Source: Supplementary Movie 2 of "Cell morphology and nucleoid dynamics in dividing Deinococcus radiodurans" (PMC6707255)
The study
The authors use spinning-disk confocal and super-resolution microscopy to examine cell shape and the nucleoid (the body of packed genomic DNA) through the cell cycle of Deinococcus radiodurans, a spherical bacterium about 2 µm across with several copies of a multipartite genome. Growing cells are found in pairs (diads) and transiently in fours (tetrads).

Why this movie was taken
It is a time-lapse companion to still images of nucleoids. Live wild-type cells, taken from exponential growth, were stained with the DNA dye Syto9 and placed on a rich-medium (TGY2x) agarose pad at 30 °C. Single panel, greyscale: bright signal is Syto9-stained DNA; cell membranes are not shown, so cell outlines and septa cannot be seen directly. 3D stacks (planes every 100 nm) were taken every 10 min on a spinning-disk confocal; how they were flattened for display is not stated. The printed clock runs from 0 to 110 min in this 12-frame file, although the description gives 3 h in total. Scale bar 5 µm.

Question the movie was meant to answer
What shapes do the nucleoids have over time in living cells, and do shape, number or position change, and in what order?

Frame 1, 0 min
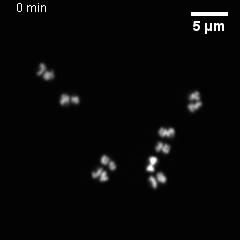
Each bright body here is a nucleoid: several copies of the multipartite *Deinococcus* genome folded into one compact mass that fills only part of a roughly 2 µm cell. Other work names the essential histone-like protein HU as one that keeps nucleoids compact (PMC9900698). These cocci grow throughout their cycle and divide by septa that close inward from the cell edge, successive planes lying at right angles, so a diad becomes a tetrad and then separates into two diads. The genome copies must therefore be replicated and shared out along an axis that turns each generation. The experiment asks whether the nucleoid changes shape before, during or after it splits.

At the start, the nucleoids lie in closely apposed twos, as expected for diads, their centres about 0.9–1.4 µm apart. The unseen septum probably lies between partners. Most pairs show a dip in DNA signal there, but the upper pair in the column of diads almost merges, so its cells have probably divided only recently. Two neighbouring pairs form a group of four, either a tetrad or two touching diads. Some nucleoids are rounded, while others are elongated, curved or lobed, which suggests an unsynchronised population. The far-right diad looks furthest on, its lower nucleoid already long and faintly two-lobed. One pair is much brighter and rather compact; its cells may have taken up more dye, packed their DNA tightly, or be damaged. Its brightest parts are clipped on display, which would hide internal folds.

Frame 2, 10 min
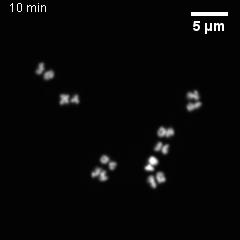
The nucleoids refold within ten minutes, but none clearly divides: each diad still holds two bodies in nearly the same places. In the diad at far left centre, one nucleoid has sharpened into a four-armed cross while its compact partner has become three-cornered. In the column of diads, one nucleoid now forms a ring around a DNA-poor centre, and the pair below it has resolved into a rod and a crescent lying side by side, probably along their shared septum.

This is fast compared with a cell cycle of about two hours, so the shape changes need not each mark a replication or segregation step. The genome probably behaves as a compact but fluid mass, its loops shifted by thermal motion, transcription and replication. Because the refolding diads keep their axes to within a few degrees, whole-cell rotation is an unlikely explanation, though a nucleoid turning inside its cell could look similar in a flattened view. The very bright pair is different: its whole axis turns by about 10°, so its new outline may owe something to rotation, and its clipped signal leaves its condition unresolved.

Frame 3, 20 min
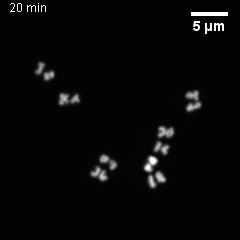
The nucleoids keep remodelling without dividing, and some folds last longer than others. In the column of diads, the ring has opened on its outer side into a hook, while its partner shows a faint paler seam between two arcs. A ring and a crescent may therefore be neighbouring states of one curved DNA mass, although tilting of a ring in the flattened view could contribute. In the group of four, one compact nucleoid has likewise become a crescent around a notch.

By contrast, the four-armed cross and the rod in the second diad of the column persist, so refolding is not equally free everywhere; replication state or confinement by a growing septum might stabilise certain shapes. Two nucleoids look closest to partitioning. In the upper-left diad, the oval nucleoid now has two lobes joined by DNA. In the far-right diad, the lower nucleoid stays stretched to about 2.3 µm with a shallow waist, lying across the diad axis. Either could be early sharing-out of genome copies or just a fold. The very bright pair changes outline but stays compact.

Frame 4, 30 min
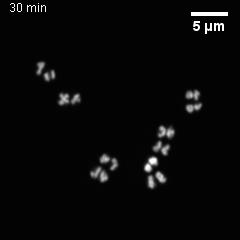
Genome shares now begin to draw apart, roughly across the diad axis. In the upper-left diad, the two-lobed nucleoid has resolved into two slim, parallel rods, with DNA signal between them down to about 40% of the fainter rod. Its partner remains one elongated mass, so sister cells need not segregate together. In the far-right diad, both elongated nucleoids have drawn into two lobes each, making a two-by-two array, but the signal between lobes is still about 70%, so these halves are probably bridged by DNA.

The split at right angles to the pair fits the alternating division planes of this species. Probably the replicated copies are being shared to either side of a new septum. Other work in this species saw the nucleoid in two when that perpendicular septum was only starting to constrict (PMC9764985); without a membrane signal this movie cannot test that order.

An earlier separation is also finishing: in the column's upper diad, the two sister nucleoids, almost merged until now, are parted by a darker line. The four-armed cross persists, whereas the column's rod has grown a side foot. The very bright pair stays compact.

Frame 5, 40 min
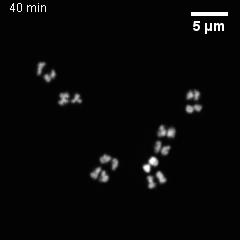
Partitioning pauses while the DNA keeps refolding. The far-right two-by-two array persists for a second frame and its lower two bodies have rounded up, as if each genome share were condensing on its own side of a new septum. Yet the signal between the shares has hardly dropped, still 60–70% of the fainter share, so a DNA bridge probably remains. In the upper-left diad, the two rods have tilted into a V whose lower ends nearly meet, and the signal between them has risen from about 40% to 60%. A DNA link, perhaps from unfinished replication or still-tangled copies, may be holding them, although overlap in the flattened view could look the same. Separation may therefore proceed unevenly along the nucleoid's length.

The unsplit nucleoids stay mobile. The cross keeps its arms while its partner opens into a three-armed figure, and the column's hook folds into a lumpy triangle. In the lowest diad, one rod has narrowed at mid-length into a dumbbell, possibly early partitioning. The very bright pair remains undivided.

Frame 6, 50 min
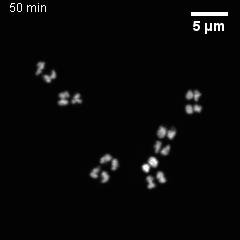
The four-armed nucleoid now begins to partition: in the far-left-centre diad, the cross has become two stacked bars, still joined at the middle, where the signal is about 70% of the fainter bar. Each bar probably inherits two of the arms, so the long-lived cross may have been a partitioning intermediate whose centre is the last link between genome shares. It kept its arms for about thirty minutes, then changed within one ten-minute interval, suggesting slow preparation and a quicker first step. The bars lie across the diad axis, as in the far-right diad, while the three-armed partner stays whole, so sister cells again segregate out of step.

Elsewhere, the upper-left V is joined more strongly at its base and the lowest diad's dumbbell has not split, so a constriction need not lead promptly to separation. In the far-right array, the gap between the lower shares deepens, while the upper two remain bridged. Unsplit nucleoids keep refolding: the column's three-lobed mass rounds into an oval, and two members of the group of four curve into crescents. One very bright nucleoid now has a slightly paler interior, so its DNA may be loosening.

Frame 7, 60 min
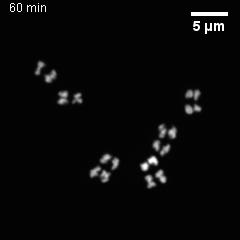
The partner of the first cross now approaches a cross of its own: in the far-left-centre diad, the three-armed nucleoid has gained a short fourth arm, while its sister is two bars meeting at a narrow middle. Similar shapes in both sisters, one behind the other, fit the idea that a cross is a stage before partitioning. The link between the first sister's bars is thinning, with signal there down to a little over half, so release looks gradual.

In the upper-left diad, the V has closed into a two-lobed body with almost no dip between its lobes, so early separation can probably reverse while genome shares remain tethered, although tilting could contribute. Its partner has stretched into a dumbbell with a thin waist, and one nucleoid of the lowest diad has gained a constriction beside its still-joined sister.

The far-right array keeps its four bodies, with signal between shares now near half. The column's oval has narrowed into a segmented, twisted rod. One of the very bright nucleoids has opened a notch and become a crescent, the same change seen earlier in its neighbours, so its DNA is still mobile, though that alone does not establish healthy growth.

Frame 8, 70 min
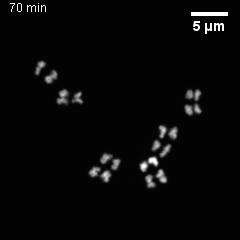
The far-right diad takes the clearest step yet toward separate genome shares: in its lower nucleoid, the signal between the two bodies halves, to about a quarter of the fainter body. Probably most of the bridging DNA has now been drawn to either side, although a thin thread could escape notice. One upper share has lengthened into a rod, so shares keep remodelling as they part.

Other half-split nucleoids shift DNA between lobes while staying joined. In the far-left-centre diad, the second cross has lost its short upper arm and looks like a slanted rod resting on a two-footed base. It may be following its sister toward two stacked bodies, though ordinary refolding could do the same. The sister's upper share has rounded up while its lower one stays spread, with a link at the middle, so two shares can apparently fold independently before release.

The upper-left dumbbell has become lopsided, its upper lobe swelling, and both nucleoids of the lowest diad keep their waists. This tethered stage can therefore last at least tens of minutes, perhaps limited by finishing replication or untangling the copies. In the column, the twisted rod bends into a hook while another nucleoid straightens. The very bright pair still shows no partitioning.

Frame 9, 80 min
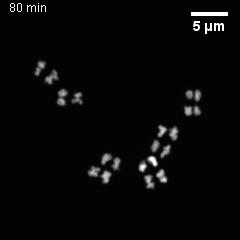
The first cross nucleoid moves closer to two bodies: in the far-left-centre diad, its upper and lower shares have both rounded up, though the signal between them is still about half that of the fainter share. Over about forty minutes, this nucleoid has passed from cross to tethered bars to compact bodies. Weakening of the tether probably lets each share relax inside its own half, perhaps helped by a closing septum we cannot see. Its sister now also has a small upper body above a two-footed lower one, but the two are broadly joined, so segregation and ordinary refolding remain possible.

In the far-right diad, the upper nucleoid now opens a clear gap as well, about ten minutes after its sister, with signal between shares down to a third. All four shares there round or notch independently.

In the upper-left diad, the former V opens forks at both ends and becomes four-armed. A cross can therefore follow an apparent early split, so the order of shapes is not fixed. The column's hook bends into a chevron and its neighbours become more lobed, while the lowest diad keeps its waists. The very bright crescent lengthens without partitioning.

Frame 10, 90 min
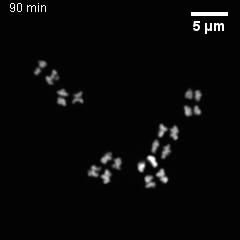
The first cross nucleoid now shows a real gap: in the far-left-centre diad, its two shares have flattened from rounded bodies into facing wedges, with signal between them down to about 30%. Rounding is therefore not a fixed endpoint. In the upper-left diad, the dumbbell also moves toward release, its waist thinning to about 40% of the fainter share. No cross was seen on the way, so a four-armed stage is probably one route to separation rather than a required step, although a brief one could fall between frames. Its sister is still joined and four-armed, again out of step.

The second far-left-centre nucleoid has opened into a clear cross made of two back-to-back arcs meeting at the middle, so a tethered nucleoid can move back and forth before release.

One nucleoid in the lowest diad now has a rounded upper share above a flat bar, with a narrow link between them. The column's chevron becomes three-armed. The very bright crescent straightens into a rod lying across its diad axis, the form that other nucleoids took before they narrowed in the middle.

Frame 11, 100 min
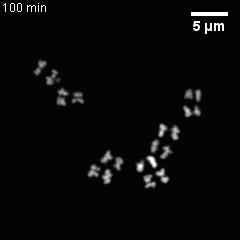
The second cross in the far-left-centre diad now looks like two stacked shares, repeating its sister's path. Its back-to-back arcs have become a flat upper bar over a two-footed lower one, but the signal between them is still about half that of the fainter bar, so a tether probably remains. It has reached this form after back-and-forth changes, well behind its sister, whose two shares keep a gap with at most a thin link on one side. A shared slow step, such as finishing replication or untangling the copies, could explain why both linger as crosses, though two nucleoids are a small sample.

In the upper-left diad, the four-armed nucleoid thins between its rounded lower share and hooked upper one, while one arm fades to a nearly detached spot, probably a DNA loop still attached by a strand too thin to resolve. Its sister's waist has thickened slightly, so release there is not steady. One lowest-diad nucleoid now has a crescent meeting a rounded body at a narrow neck. In the column, one rod gains a shallow waist and its neighbour becomes three-armed. The very bright pair still has not partitioned.

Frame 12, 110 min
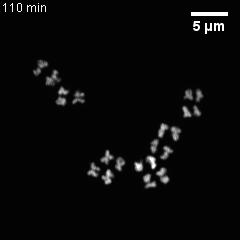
Crosses now appear in the group of four, suggesting that more cells are nearing partitioning. Its upper nucleoid has gone from a lobed mass to a four-armed cross, and its left one keeps four arms around a narrow middle. A third has opened a DNA-poor centre in its upper lobe, so a ring-like fold can form within part of a nucleoid. This frame is crisper and grainier than earlier ones, so the finest arms need caution.

In the far-left-centre diad, the first-split shares stand well apart, but their sister's bars have curved back into arcs that touch, so a tether probably remains there. In the upper-left diad, the nearly detached spot has rejoined its nucleoid as an arm, supporting a still-attached loop. The lowest diad's shares remain paired across narrow necks.

The far-right shares are now the best separated, with signal between them at 20% or less, yet they keep reshaping, so remodelling occurs before, during and after separation. The very bright nucleoids bend and grow projections but never partition here. Like their neighbours they have moved apart, to about 1.9 µm between centres, and one has elongated, so delayed progress is at least as likely as damage.

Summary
*Deinococcus* nucleoids behave as compact but fluid masses of several genome copies, which refold continuously and are then gradually shared between future daughter cells. Refolding was visible from the first interval (0–10 min), through rings, crescents, rods and crosses. The far-right diad led: its nucleoids were elongated at 0–20 min, four bridged bodies from 30 min, and clearly gapped by 70–80 min, with signal between shares falling from about 70% of the fainter share to 20% or less at 110 min. In the far-left-centre diad, one nucleoid held a cross from 10 to 40 min, became two tethered bars at 50 min and showed a gap from 90 min; its sister approached a cross at 60 min, was clearly four-armed at 90 min and still touched at the end. In the upper-left and lowest diads, waists narrowed until the signal there was roughly half that of the shares (90–110 min).

Partitioning ran across the diad axis, as expected from alternating division planes: by 110 min all eighteen nucleoids had their long axis 62–88° from it. Sister nucleoids also drew apart in all nine pairs, from about 0.9–1.4 to 1.8–2.3 µm, probably as their cells grew. Gyrase inhibition causes segregation defects in this species (PMC4863600), so untangling copies may limit release, but this was not tested here.

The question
The movie answers this largely for shape and position, partly for number. Shape changes first and never stops. Beneath the wandering there is a common direction: a rounded, ring-like or crescent form lengthens into a rod, branched body or cross lying across the diad axis, then narrows and splits. The column shows the first part (ring at 10 min, crescent at 20–30, long branched form by 90–110), the lowest diad the second (rods at 0–30 min, dumbbells by 60, near-separate lobes by 110). The study's companion HU-mCherry movie shows a similar crescent-to-rod-to-dumbbell passage. The last step varies: a cross in the far-left-centre diad, a dumbbell in the upper-left, and reversals in both diads. Number changes late and gradually, through a tethered stage lasting tens of minutes. Position changes steadily alongside. Without membranes, these steps cannot be ordered against septum closure. Ten-minute sampling, flattened stacks, blur between shares about 1 µm apart, an image that sharpens gradually, and less than one full cycle per cell leave brief intermediates and complete release uncertain.

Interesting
Early partitioning looks reversible. The upper-left nucleoid formed two rods with signal between them down to 40% (30 min), then closed to almost no dip (60 min) and became four-armed (80 min). Loss of focus is unlikely, because the image did not blur over this time. Genome shares may remain tethered and recoil; confidence is moderate, because tilting could mimic this. Imaging labelled origins and termini with a membrane dye in 3D, with and without a gyrase inhibitor, would test it.

Sister nucleoids often partition out of step: in the far-left-centre diad, the first cross was present at 10 min and the second only from 60–90 min. The far-right sisters, by contrast, opened gaps within about ten minutes of each other. Replication timing may be set separately in each cell, or inherited genome copies may differ. I am confident of the asynchrony, not its cause; tracking a labelled replisome protein and DNA content through lineages would help.

The very bright nucleoids never partitioned, yet moved apart from about 1.1 to 1.9 µm, much as the neighbouring column diads did, while the pair turned by about 50°. One went from rounded (to 50 min) to crescent (60–70) to a 1.9 µm rod (90–100), the course seen in other cells. Their cells are therefore probably alive and simply younger or delayed, although pushing by neighbours could help part them. Confidence is moderate to low, with one pair; membrane and viability dyes plus longer imaging would decide.

